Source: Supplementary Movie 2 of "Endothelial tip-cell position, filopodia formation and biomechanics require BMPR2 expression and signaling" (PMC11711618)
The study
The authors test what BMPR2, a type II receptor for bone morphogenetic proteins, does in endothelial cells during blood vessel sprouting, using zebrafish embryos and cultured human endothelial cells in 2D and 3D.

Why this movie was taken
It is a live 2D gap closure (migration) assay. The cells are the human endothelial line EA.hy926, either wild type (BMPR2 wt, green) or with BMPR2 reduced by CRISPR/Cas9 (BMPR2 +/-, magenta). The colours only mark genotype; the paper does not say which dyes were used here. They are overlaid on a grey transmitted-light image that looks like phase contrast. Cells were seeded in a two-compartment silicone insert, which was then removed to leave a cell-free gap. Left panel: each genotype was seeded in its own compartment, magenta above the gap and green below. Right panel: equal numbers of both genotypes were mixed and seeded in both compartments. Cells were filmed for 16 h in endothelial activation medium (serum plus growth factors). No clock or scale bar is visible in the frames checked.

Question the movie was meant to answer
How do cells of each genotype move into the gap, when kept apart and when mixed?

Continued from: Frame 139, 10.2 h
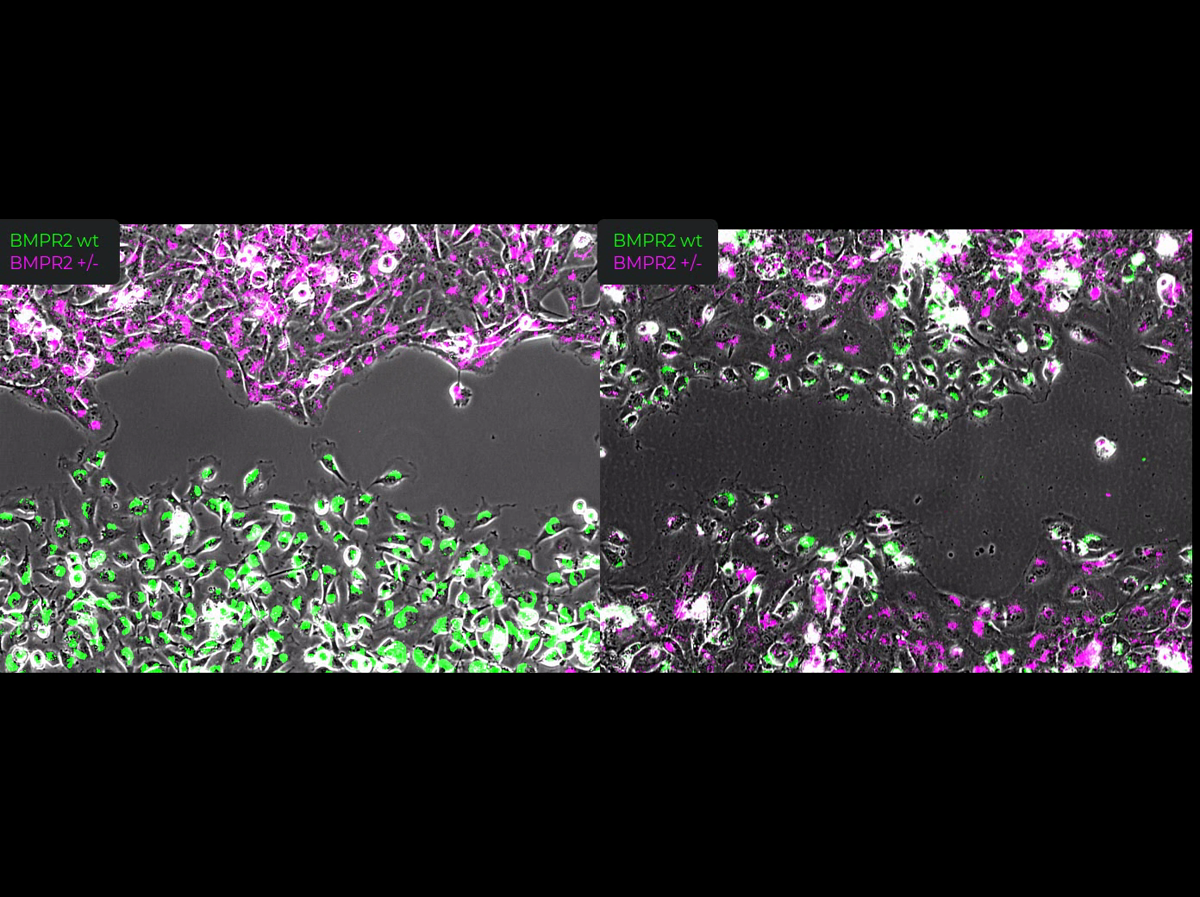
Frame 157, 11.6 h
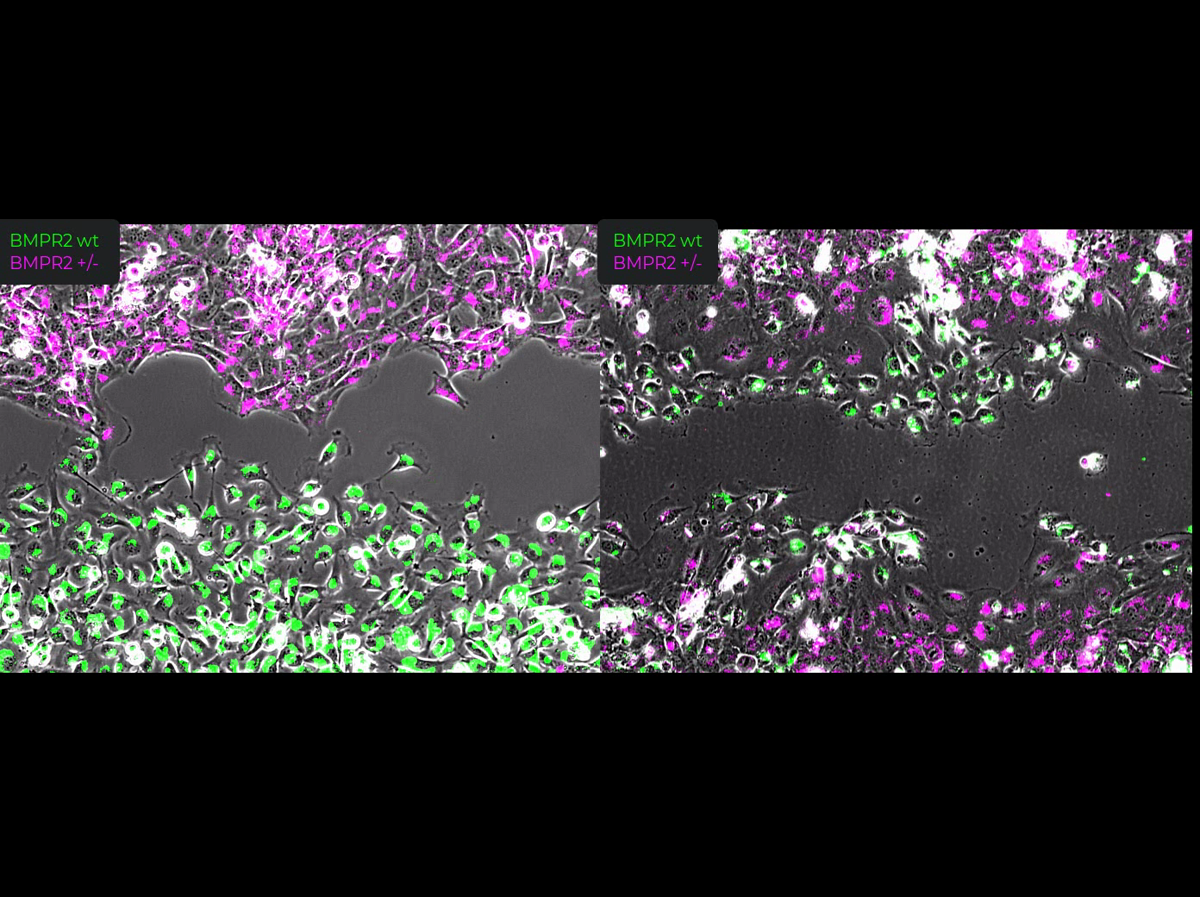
The gap in the separate culture is now starting to bridge. Wild-type cells next to the foremost BMPR2 +/- lobe elongate toward it, and by 10.7 h their edges appear to meet the lobe, though phase contrast cannot show whether cadherin junctions have formed. By 11.6 h their cell bodies lie directly beneath it.

Elsewhere the wild-type front pulls itself thin. A leader with a ruffled lamellipodium moves ahead while staying linked to followers by slender strands at 11.6 h, probably stretched contacts or late-releasing rear adhesions. Of the two separated leaders ahead of the front, one comes right up to the tip of the BMPR2 +/- wedge by 10.7 h, rounding as it does, then turns alongside it without clearly joining, perhaps through contact inhibition. The other gains little net ground, so polarity alone does not guarantee progress. Several wild-type cells round up, possibly for division.

The second BMPR2 +/- leader re-spreads by 10.7 h and by 11.6 h lies close to its sheet, touching it only at a narrow point. Its thread therefore did not precede immediate escape, but the link is slight.

The mixed margins continue to approach each other, with the wild-type row unbroken along much of one side and both genotypes at the edge of the other. In the attached pair in the gap, the wild-type-labelled partner raises only small ruffles, so it is probably weakly spread.

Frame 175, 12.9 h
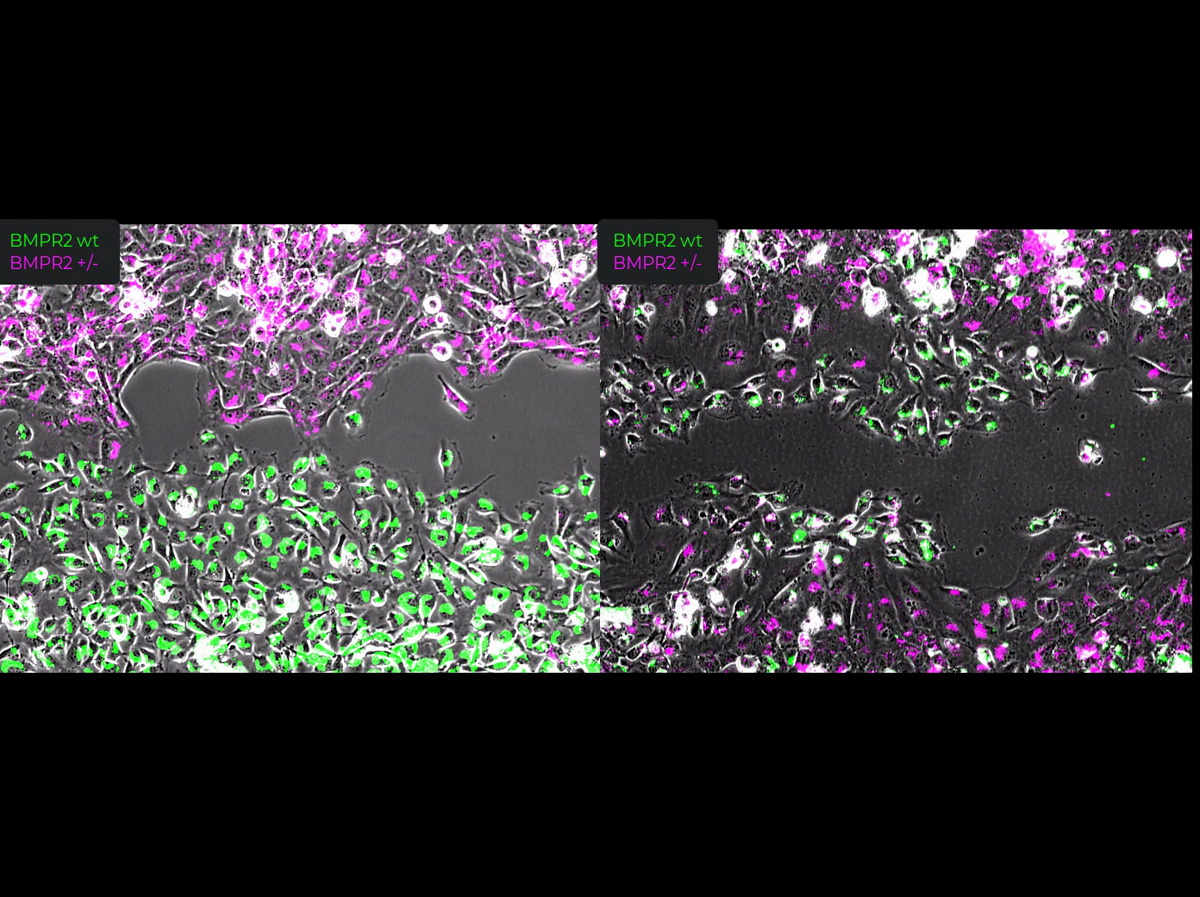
The separate culture is moving from isolated bridging to broad closure, splitting the remaining gap into pockets. Wild-type cells now line the underside of the foremost BMPR2 +/- lobe. The tethered wild-type leader loses its slender rear strands by about 12.0 h, moves toward the opposing wedge and is beside it by 12.9 h, while followers with thin lamellae fill the space behind. Those strands were therefore temporary, probably late-releasing adhesions or stretched contacts. Of the two separated wild-type leaders, one nears the wedge's flank while the other travels largely along the gap, so motility without neighbours does not ensure directed closure.

The second BMPR2 +/- leader narrows into a spindle, keeps a last thread to the rim at 12.4 h and appears detached by 12.9 h. Its link was therefore releasable, and reduced BMPR2 does not prevent escape. Smooth bay rims persist, consistent with shared tension.

In the mixed culture, wild-type-rich patches advance modestly and the BMPR2 +/- cells overtaken earlier remain behind the wild-type row. The bay lined by BMPR2 +/- cells on the other side has still barely moved, leaving the widest part of the gap in front of it.

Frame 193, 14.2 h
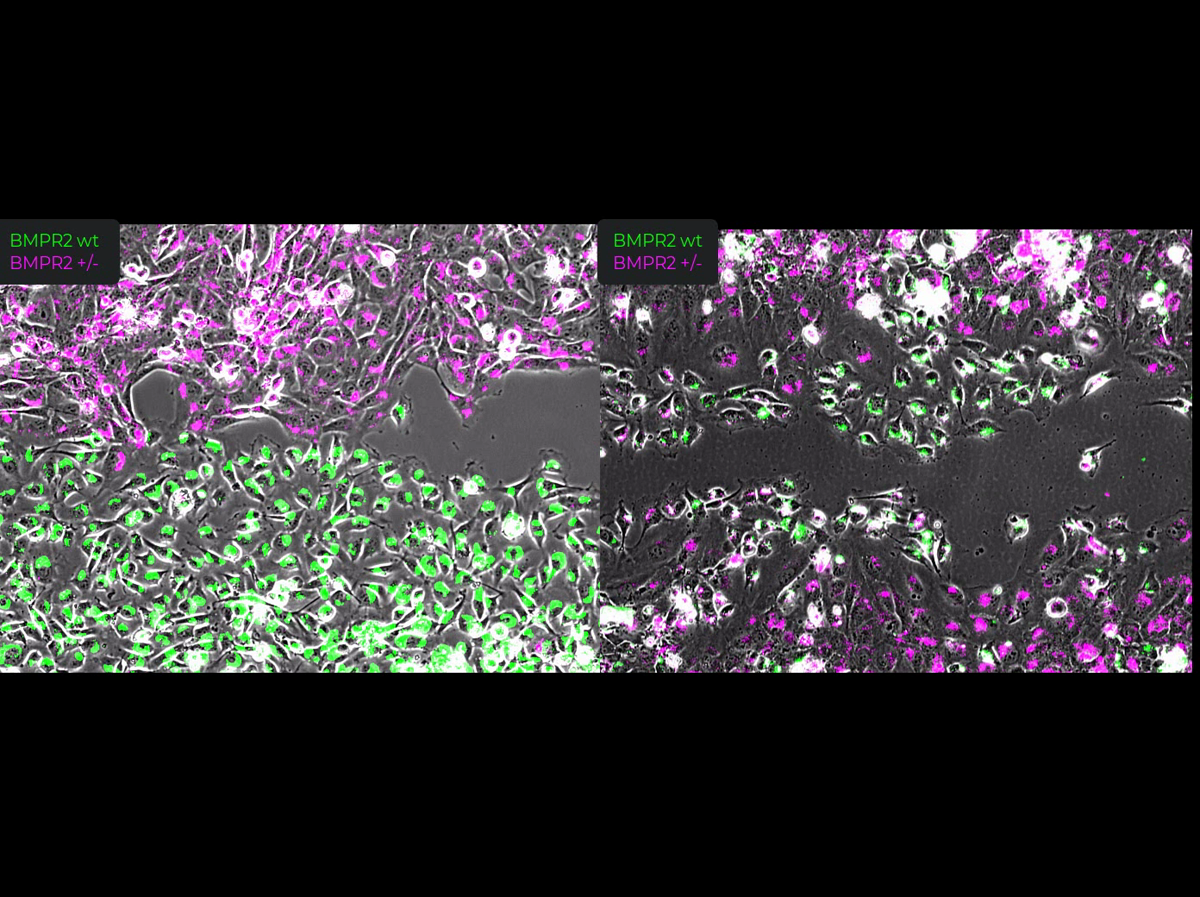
Closure in the separate culture now spreads outward from the bridged sites, as both genotypes shrink the trapped pockets but seem to use different edges. The wild-type cells advance across a broad front, pushing thin, ruffled lamellipodia into the pockets. The BMPR2 +/- cells keep smooth, concave rims on several sides, consistent with shared tension, yet beside the largest trapped pocket they also spread a thin lamella inward, so they have not lost protrusive capacity. A BMPR2 +/- cell rounded on a bay rim at 12.9 h appears as a pair by 13.3 h, probably a division. Where the fronts meet, the genotypes mostly abut with little mixing, perhaps through contact inhibition or new junctions.

The detached BMPR2 +/- leader is alongside its sheet again by 13.8 h as cells behind it catch up, so its escape was temporary. The wild-type leader that travelled along the gap is likewise no longer isolated by then.

In the mixed culture, the gap remains open and its margins move little. In the attached pair, the wild-type-labelled partner extends a long process by 13.8 h while the BMPR2 +/- body on it stays round. The spreading partner can thus adhere and polarize, and may be hampered by its passenger.

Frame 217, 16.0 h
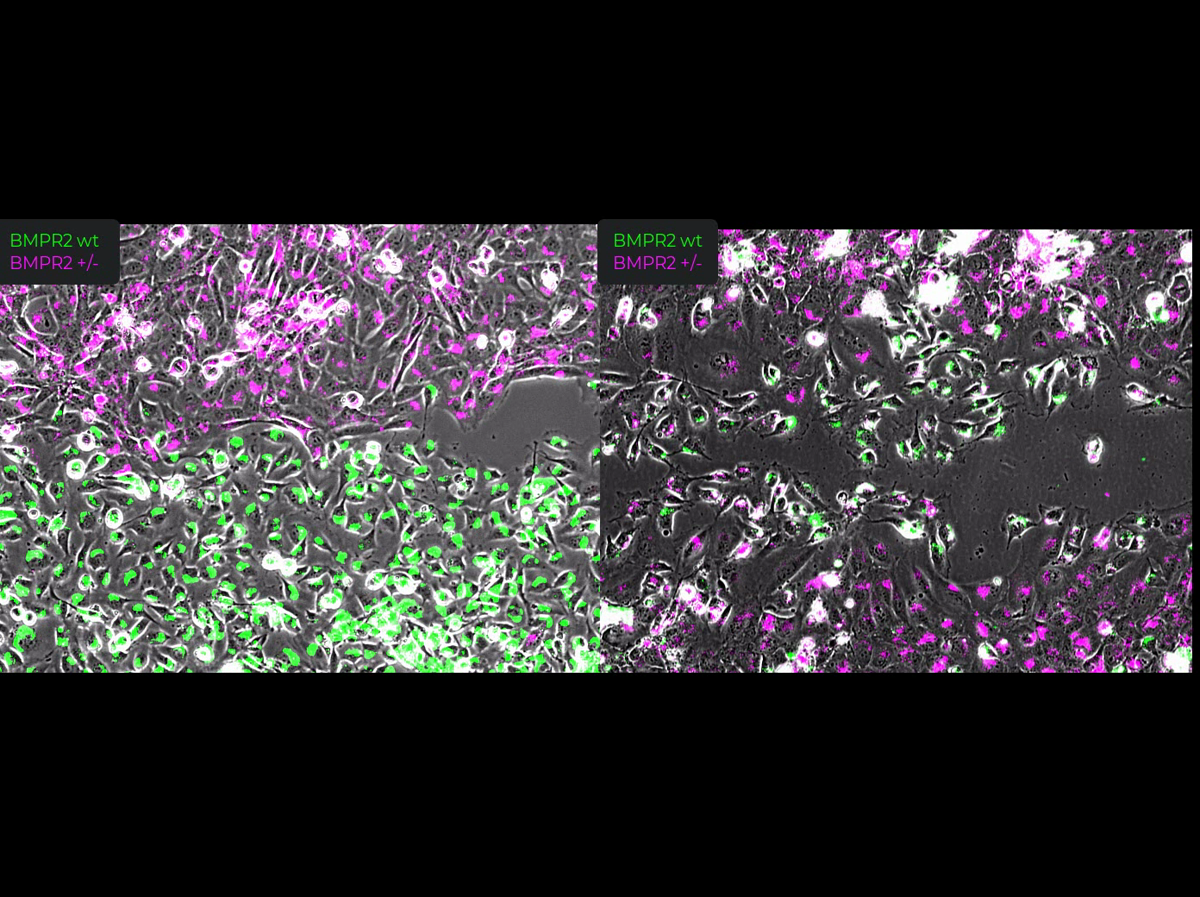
The separate culture is nearly sealed, and wild-type cells do most of the visible filling. Their lamellipodia and cell bodies occupy the pocket beneath the arched BMPR2 +/- rim by 15.7 h, while the elongated mutant cells along that rim stay smooth and aligned, consistent with shared tension. The largest trapped pocket narrows to a slit as its BMPR2 +/- sides converge, and wild-type signal appears inside it before it closes by 16.0 h. One image of this culture is repeated until about 15.0 h, so that stillness is not a pause in migration. The wedge has met the wild-type front, leaving one pocket. The genotype boundary remains fairly sharp, though a few wild-type cells now lie within it.

The mixed margins nearly touch at their narrowest part, where a slender process from one side reaches the other by about 15.6 h, but the gap stays open elsewhere. It is widest before the bay lined by BMPR2 +/- cells, which has moved only about a tenth of the gap width in 16 h while wild-type-rich groups nearby moved four to five times as far. Other BMPR2 +/- cells do sit at the edge. The wild-type-labelled partner in the attached pair rounds up again, so its polarity was transient. Overall, wild-type cells invade more readily in both settings. Unequal density and patchy placement prevent assigning this wholly to BMPR2, and the loss of front positions seen here looks like overtaking, not active expulsion.

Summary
Endothelial cells close a gap by pulling themselves forward with lamellipodia while junctions, tension and crowding link them to neighbours. In the separate culture, the wild-type population began sparser, filled its own spaces and raised ruffled lamellipodia by 2.2 h. Both fronts gained about 13% of the gap width by 4.9 h; over the next 4.9 h the wild-type front gained about twice as much as the BMPR2 +/- front. By 9.3 h several wild-type leaders had outrun their neighbours, and some later came apart, repolarized or were caught up. The BMPR2 +/- population moved as a more continuous sheet, with a leading wedge between smooth, concave bays and probable divisions behind the tip (8.9 to 10.2 h). One of its leaders also detached by 12.9 h and lay against its sheet again by 13.8 h, so reduced BMPR2 does not abolish protrusion or escape. The fronts met locally from about 10.7 h, split the gap into pockets by 12.9 h, and left mainly one by 16.0 h. In the mixed culture, wild-type-rich groups moved ahead from 2.2 h. By 9.8 h wild-type cells had closed ranks in front of a BMPR2 +/- edge cell, and a bay lined by BMPR2 +/- cells hardly moved. The gap was still open at 16.0 h.

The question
The movie answers partly. Kept apart, wild-type cells cover more of the gap, through a broad ruffled front with detaching leaders, while BMPR2 +/- cells advance less and more as a sheet; the difference appears after about 5 h (4.9, 9.3 and 12.9 h). When mixed, wild-type-rich groups lead on both sides and BMPR2 +/- stretches lag, although BMPR2 +/- cells occupy parts of one edge throughout (4.4, 9.8 and 16.0 h). Wild-type cells therefore take or keep the front more readily, in one place by visibly overtaking a BMPR2 +/- cell. However, wild-type label was already enriched at the mixed rims at the start, and density differs in the separate culture. Single fields cannot show active competition or assign the difference wholly to BMPR2. The study's mosaic-spheroid movie, in which wild-type cells predominate in the sprouts while much BMPR2 +/- label stays on the bead, points the same way.

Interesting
First, the mixed gap closes as fast as the separate one until about 9.8 h (roughly a quarter of each field still bare), then falls behind, with about 8% bare at 16.0 h against 2%. Much of the residual space lies before the bay lined by BMPR2 +/- cells, which moved about a tenth of the gap width while wild-type-rich groups moved four to five times as far. I am confident of the pattern in this field, not of its cause. Density-matched pure and mixed cultures, with dyes swapped, would test it.

Second, BMPR2 +/- cells line smooth, arched rims in both cultures, whereas wild-type edges ruffle. Reduced BMPR2 may shift the balance from protrusion toward contractile tension. This fits earlier EA.hy926 clones with one mutated copy, which had more myosin phosphorylation, stiffer cells and stress fibres along junctions [PMC6927666]. I have moderate confidence for the shapes and low-to-moderate confidence for the mechanism, since nothing here reports force. Imaging actin and phosphorylated myosin, laser-cutting rims, inhibiting ROCK and restoring BMPR2 would test this.

Third, the genotypes mostly abut after meeting, with only limited mixing by 16.0 h. Contact inhibition or different adhesion could hold the boundary; those earlier clones had exchanged VE-cadherin for N-cadherin [PMC6927666], but too little time has passed to be sure. Longer tracking with both cadherins imaged, alongside same-genotype fronts in two dyes, would show whether the boundary depends on BMPR2.

